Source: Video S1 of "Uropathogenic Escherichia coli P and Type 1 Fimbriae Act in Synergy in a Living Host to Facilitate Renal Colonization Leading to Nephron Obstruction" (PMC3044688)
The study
The authors slowly infuse GFP+-expressing E. coli into single superficial nephrons of the exposed kidney of living, anaesthetised rats and follow the infection by multiphoton microscopy. They compare strains with and without P fimbriae or Type 1 fimbriae, to test what these attachment organelles do in a living kidney where filtrate flows through the tubules.

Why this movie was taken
It is a short, fast recording of a tubule 8 h after infusion of ARD42, a GFP+ derivative of the E. coli K-12 laboratory strain W3110 that makes Type 1 fimbriae but has no P fimbriae. Green: bacteria. Blue: 10 kDa cascade-blue dextran, co-infused, outlining the proximal tubule epithelium. Cyan: nuclei (Hoechst 33342). Single panel; a clock in seconds is printed top left, starting at 0. The caption gives 60 s in total (8.5 fps), but other text about this video says 70 s. No scale bar is given.

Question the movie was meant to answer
How do bacteria lacking P fimbriae behave inside the tubule, under the conditions of a living kidney, over about a minute?

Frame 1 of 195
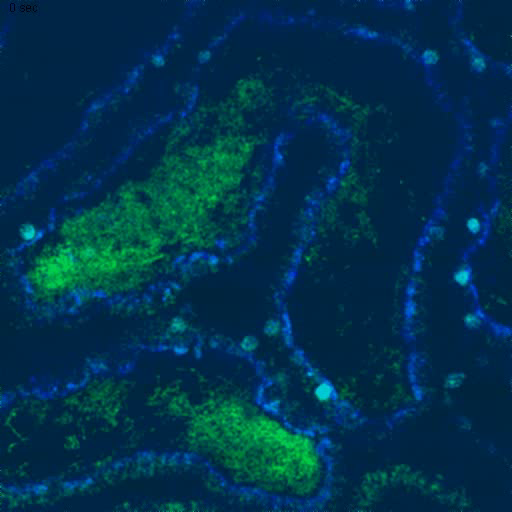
The system is a superficial proximal tubule in a living rat kidney. Its epithelial cells filter nothing themselves. They reclaim fluid and solutes from filtrate arriving from the glomerulus, and they endocytose small molecules such as the 10 kDa dextran, which here traces the luminal border of each convoluted loop; the Hoechst-stained nuclei lie along and between these borders. Pressure and flow in the lumen normally sweep away anything not attached. The experiment asks whether ARD42, which can bind mannosylated surfaces through Type 1 fimbriae but lacks the P fimbriae that bind Gal-Gal glycolipids, can hold its place against that flow.

Eight hours after infusion the bacteria have colonised the lumen heavily, probably by multiplying there from a small inoculum. They form dense masses in two loops, packed most tightly at the rounded ends, where the tubule probably turns out of the optical plane, and thinning to loose strands elsewhere. The neighbouring limb holds only scattered bacteria. The masses occupy much of the tubule's centre as well as its edge, so many bacteria cannot be touching epithelium in this plane. The dextran-lined border remains largely continuous. One frame cannot tell whether these bacteria are fixed, drifting or swimming, or whether filtrate still flows; the coming seconds should.

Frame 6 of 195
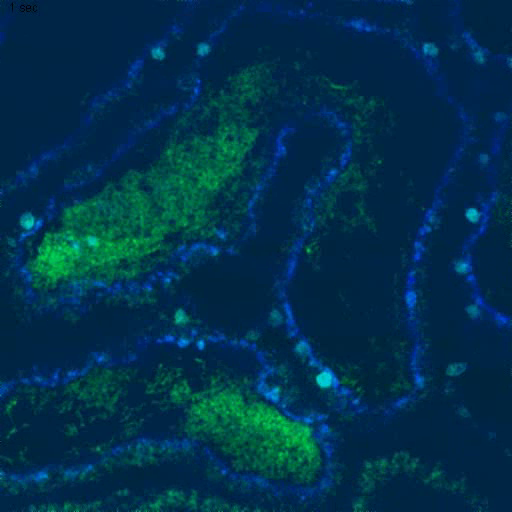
Over this first second or so both bacterial masses stay packed in their tubule ends, with no rapid washout. The whole field shifts together, nuclei, dextran-lined epithelium and bacteria alike, so most of this motion is the kidney itself moving, not filtrate carrying bacteria along. Relative to the epithelium, the larger mass may have slipped by about a quarter of a nuclear diameter, away from its rounded end. That is about as large as the uneven distortion between wall nuclei, so it cannot yet be called transport, and attachment cannot be inferred from it either.

Local rearrangement is seen mainly at the looser margins: the rounded clump at the open end of the larger mass becomes more diffuse, and short streaks appear briefly beside the smaller one. Individual bacteria may be moving there, but the focal plane also drifts slightly, as some nuclei fade and others sharpen. Two nuclei stand out more clearly within the larger mass. They may belong to the tubule wall just out of plane, or to host cells in the lumen.

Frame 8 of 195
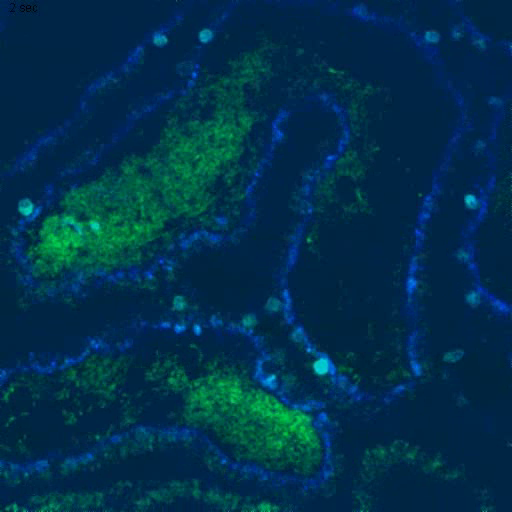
The larger bacterial mass is beginning to slide along its lumen. The kidney is still shifting and carries everything with it, but against the wall nuclei the two embedded nuclei and the bacteria around them have now gained about half a nuclear diameter since the start, away from the rounded end. That is roughly 1 µm per second if the nuclei are 5-6 µm wide, far slower than free filtrate, so it is a creep of the mass and not a washout. The smaller mass and the scattered bacteria in its limb show no displacement along the lumen beyond the distortion of the tissue, so the push is not shared by both loops.

Because the embedded nuclei travel with the bacteria, they probably belong to host cells in the lumen. One of them now appears as a thin, curved band, while its neighbour stays compact. A bent or lobed nucleus would suit a leukocyte or a shed epithelial cell, though a different optical slice could also change its shape. The same movement through focus keeps the altered fine texture within the mass from being firm evidence of swimming.

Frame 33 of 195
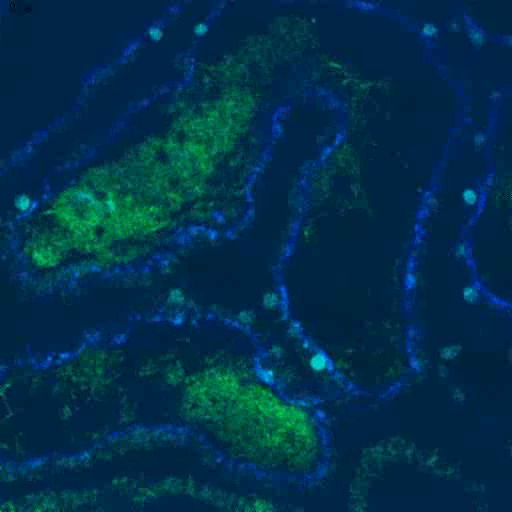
Bacteria in the larger mass keep sliding along the lumen as a cohesive body. Measured against the wall nuclei, the two embedded nuclei and a nearby bacteria-free hole move together by about 1.7 nuclear diameters, away from the rounded end, at a pace still near 1 µm per second. The nuclei therefore probably belong to host cells in the lumen, since wall cells would stay with the epithelium. Behind them the packed bacteria pull away from the rounded end, and a dark cleft opens over several seconds. A small clump there, faint at first, becomes compact and bright and begins to follow the core, so it is not simply a residue left stuck to the wall; bacteria may be entering from tubule outside the plane. At the open end, a faint fringe of bacteria reaches farther round the bend.

Slow filtrate flow, or pressure behind a near-blockage, could be pushing loosely attached bacteria. Swimming would not easily move bacteria, nuclei and holes together, though focus drift may exaggerate the cleft. The smaller mass and the scattered bacteria beside it stay in place, so movement differs between loops.

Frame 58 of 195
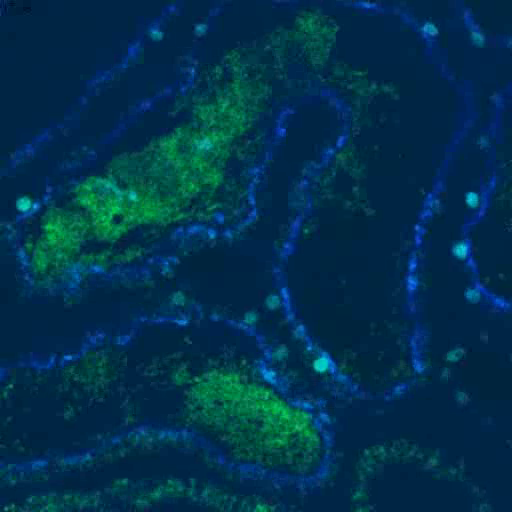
The bacteria of the larger mass keep creeping along the lumen, away from the rounded end: against the steady wall nuclei, the two embedded nuclei and the round hole beside them advance together by about 1.6 nuclear diameters. The pace holds at first, then drops to roughly half in the last few seconds. At the leading end, the faint fringe becomes a denser clump at the bend, so resistance there may be rising, or the push behind the mass may be easing. A third nucleus comes into view deep in the mass, probably another host cell.

Behind the cleft, the small clump moves with the core and grows over these seconds until bacteria fill much of the rounded end. Most likely they are being carried in from tubule outside the plane. Division is far too slow to explain it, though focus drift may contribute. A thin layer beside the lower wall barely moves, as slower flow near the epithelium, or attachment, would produce.

The smaller mass still stays put, so transport remains local.

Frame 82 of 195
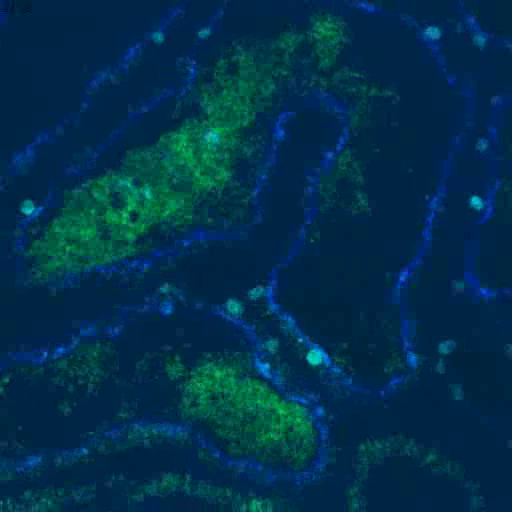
The bacteria of the larger mass keep travelling along the lumen as one body: the embedded nuclei and their bacteria-free hole advance together by nearly one nuclear diameter past the nearby wall nuclei. That is little more than half the travel of the previous interval, so the slide has slowed. The pace is now probably about 0.6 µm per second if those nuclei are about 5-6 µm wide. Free filtrate in the first part of a human proximal tubule is estimated at about 0.8 mm per second [PMC10117878], roughly a thousand times faster, so this loop is probably nearly obstructed, with weak flow pushing a cohesive plug.

Behind the core, the incoming bacteria travel somewhat faster and progressively fill the cleft, so the rounded end and core are nearly continuous again; ahead, bacteria thicken in the gap before the clump at the bend. A second dark hole stands out beside the curved nucleus, perhaps a host cell body that excludes bacteria, though a tissue shift has just changed the optical slice.

The clear gap separating the core from the lagging wall layer vanishes abruptly with the same tissue movement, so I would not read it as renewed attachment. The smaller mass still moves only with its tubule.

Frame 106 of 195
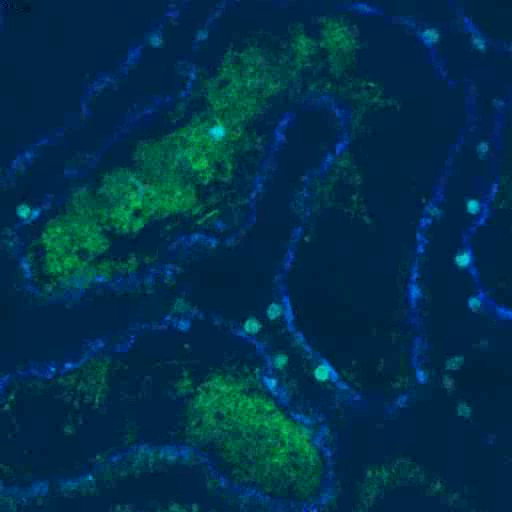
The larger bacterial mass keeps creeping toward the bend as a plug, at close to its last pace. Relative to nearby wall nuclei, the brightest embedded nucleus and the curved one advance by roughly 0.8 of a nuclear diameter. The clump leading at the bend gains slightly more, about one diameter, and bacteria there now form two broad, adjoining lobes, consistent with material accumulating or squeezing through.

The clear space between the core and the lagging wall layer returns abruptly with a tissue shift and then persists, supporting the view that its earlier disappearance reflected a different optical slice rather than reattachment. The core's lobed outline and the loss of its largest hole may share that cause.

Beside the core, several thin bacterial streaks lie roughly along the lumen and persist for seconds. They could be elongated cells, or chains aligned by shear; their persistence makes brief swimming tracks less likely.

The smaller mass still rides with its tubule, without net displacement along it, so the weak push remains confined to one loop.

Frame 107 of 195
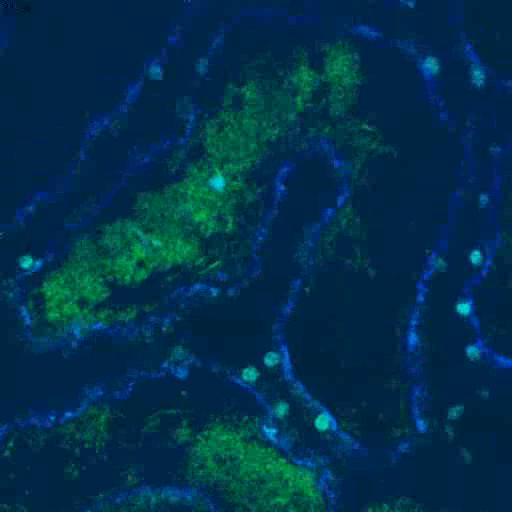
The kidney lurches within this single frame step, and the infected tubules go with it as a unit. The wall nuclei, dextran-lined epithelium and both bacterial masses are displaced by about three nuclear diameters, probably by a breath or other body movement. The bright embedded nucleus and its surrounding bacteria keep station with wall nuclei on either side, so this jump is not a surge of filtrate. At the plug's slow pace, less than a tenth of a nuclear diameter of creep would be expected here, too little to see.

The plug stays cohesive through the jolt: its bulk does not slosh against the wall, and the clear space beside the lagging layer persists. The thin streaks also keep their orientation and place beside the core, further favouring elongated bacteria or chains over swimming tracks. The bend's two lobes look stretched because tissue moved during the scan, as nearby wall nuclei show the same uneven shift, so I would not read that as bacteria advancing.

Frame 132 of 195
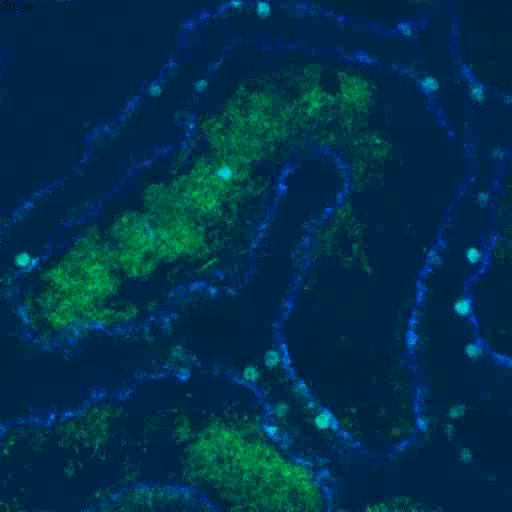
The larger bacterial mass goes on creeping after the jolt, so it neither dislodged the plug nor stopped the weak push behind it. The kidney itself stays in its new position, which suits a lasting body shift better than a breathing cycle. The bright and curved embedded nuclei advance together by roughly two-thirds of a nuclear diameter past the wall nuclei, close to the pace of the last full interval. At the bend, the outer lobe moves about twice as far, nearly 1.3 diameters, and more sideways than the core. The front therefore follows the curve of the lumen and is being drawn out ahead of the core, as a soft plug pushed along a tube would be. Loose strands just inside this lobe, at the bend itself, are carried along by about half a diameter.

The thin streaks beside the core, by contrast, barely move relative to the wall, and the tail of the lagging layer also stays put. Strands farther down the limb hold their place too. The plug is therefore sliding past a nearly stationary margin. Type 1 fimbriae might anchor bacteria there, but near-zero flow at the wall, or trapping in mucus or debris, could do the same.

The smaller mass shows no net displacement.

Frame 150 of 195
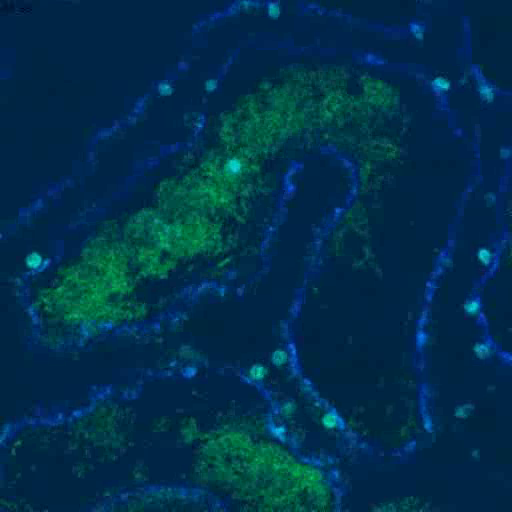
The larger bacterial plug keeps creeping and its front is turning farther into the bend, so the weak push behind it persists. The bright embedded nucleus gains about 0.4 of a nuclear diameter on nearby wall nuclei, close to the previous pace over a shorter interval. The leading lobe and the notch behind it again gain about twice as much, nearer one diameter, and bacteria fill the space between this lobe and the inner bend. The front is therefore stretching or loosening, though focus drift could exaggerate this. The rounded end stays full, in keeping with supply from outside the plane.

The core's large hole reappears during a brief tissue lurch, then is lost again as the kidney settles. That supports a different optical slice, not bacterial refilling, as the cause of its earlier disappearance.

The streaks beside the core hardly shift, so the margin still lags. Strands next to the front creep round the bend with it, while those farther down the limb hold still. The limb ahead remains almost free of bacteria, and the smaller mass shows no net transport.

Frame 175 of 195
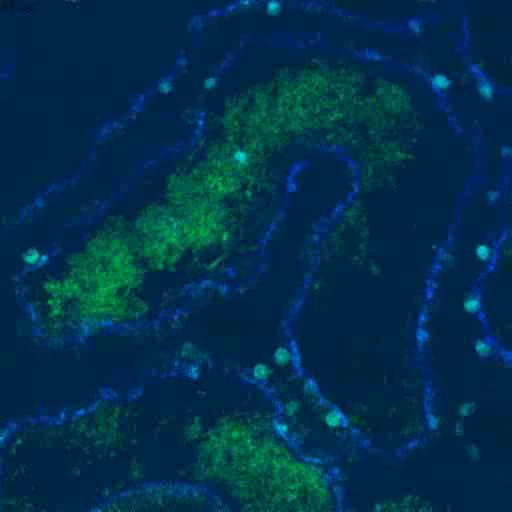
The larger bacterial plug keeps creeping at a steady pace: the bright embedded nucleus gains about 0.6 of a nuclear diameter on the nearby wall nuclei, perhaps 0.4 µm per second. At the front, the outer lobe and its notch again advance farther, by about one diameter, and the lobe spreads round the bend; most of this lead is gained early in the interval. This supports real stretching of the front, perhaps because bacteria there are less tightly held together or meet less resistance.

At the rounded end, the tail now draws away from the epithelium. A gap opens progressively, by about the same distance as the nucleus travels, and the trailing edge becomes ragged, leaving only faint bacteria at the wall. A dark hollow also opens just inside this edge, between a thin trailing rim and the core. Supply from outside the plane therefore no longer seems to keep this end full, although focus drift could contribute. If so, the push continues while fewer bacteria arrive, which would suit fluid entering behind the plug.

The margin streaks and the strands down the limb stay nearly still, while strands beside the front move round the bend with it. The smaller mass keeps its place.

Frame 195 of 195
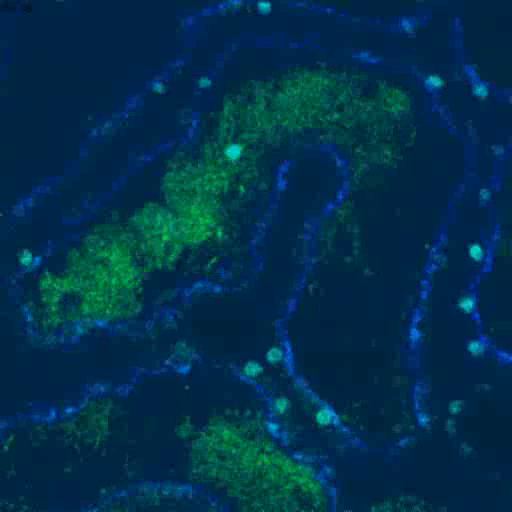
The larger bacterial plug slows further as the recording ends. The bright embedded nucleus gains about 0.4 of a nuclear diameter on the wall nuclei, the core and tail 0.2 to 0.35, and the front about 0.5, so the front no longer clearly outruns the rest. Since the first seconds the pace has fallen to a third or less, as it would if a pressure difference were being relieved, or if resistance rose as the front entered the bend.

The gap in the rounded end stops widening, leaving sustained emptying unproven. The hollow inside the tail persists and becomes rounder, perhaps a host cell body or a void in the plug. Margin streaks, strands down the limb and the smaller mass hold still.

Over the whole recording, bacteria without P fimbriae persist as cohesive luminal masses, one sliding past a nearly stationary margin. Type 1 fimbriae probably help bind them together: in a flow chamber lined with renal cells, uropathogenic E. coli without the tip adhesin FimH grew as a layer on the cells and rarely built microcolonies [PMC10117878]. Weak flow may equally spare the masses from washout. Separating these effects needs the comparison strains.

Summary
A proximal tubule normally flushes away anything unattached, because filtrate flows along it. Eight hours after infusion, ARD42 bacteria fill much of the lumen in two loops as dense masses, presumably after multiplying there. Times assume 60-70 s in total.

The larger mass slides along its lumen from the first seconds. It has gained half a nuclear diameter on the wall by frame 8 (about 2 s) and two by frame 33 (10-12 s), carrying embedded nuclei and a bacteria-free hole. Its pace roughly halves around frame 50 (15-18 s), as a clump gathers at the bend. A whole-kidney jolt at frame 107 does not break it. Between about frames 100 and 160 its front turns round the bend and moves up to twice as far as the core, while marginal streaks stay nearly still. A gap and a hollow open behind it by frame 175, and creep slows further at the end. Total travel is about seven nuclear diameters, at first near 1 µm/s and later below 0.5 µm/s if nuclei are 5-6 µm wide. The smaller mass shows no net transport.

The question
The movie answers this partly. Bacteria lacking P fimbriae can remain in the tubule at 8 h as large, cohesive luminal masses. Over a minute, one slides slowly as a unit, decelerating throughout, and the other stays in place. The sliding plug is not firmly anchored to epithelium, since its core passes a nearly stationary margin. Bacteria scattered beside the smaller mass and down the limb mostly keep the same positions for many seconds, so they neither wash out nor visibly swim. In the same study's recordings of its strain LT004 at 4 and 8 h, the luminal masses move only with the tubule wall; these are single recordings, so they do not show that P fimbriae make the difference. Type 1 fimbriae probably help bind bacteria together, as they do in a renal-cell flow chamber [PMC10117878], but this movie has no strain without them. Flow was inferred, not measured, so weak flow may explain retention as well as cohesion does.

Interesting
1. Nuclei travel inside the plug from the first seconds to the end, so host cells are probably embedded in it. They could be leukocytes or shed epithelium. I am confident that they move with the bacteria, but unsure of their identity. Neutrophil and epithelial markers, with z-stacks, would decide.

2. One mass creeps while its neighbour stays still; the creep slows from the start, and the front outruns the core for part of it (about frames 100-160). A deformable plug in a nearly blocked loop, relaxing under a weak pressure difference or meeting resistance at the bend, could explain this. I am confident of the motion, less of the cause. A freshly injected, freely filtered tracer would measure flow in each loop, and micropuncture would measure pressure. Fast z-stacks would separate stretching from focus drift.

3. Thin streaks persist beside the moving core (frames 106-195). They may be elongated bacteria or chains held at the wall or in near-zero flow. My confidence is low. High-resolution imaging with a membrane or septum marker would distinguish filaments from chains, and a Type 1-deficient strain or mannoside would test anchoring.

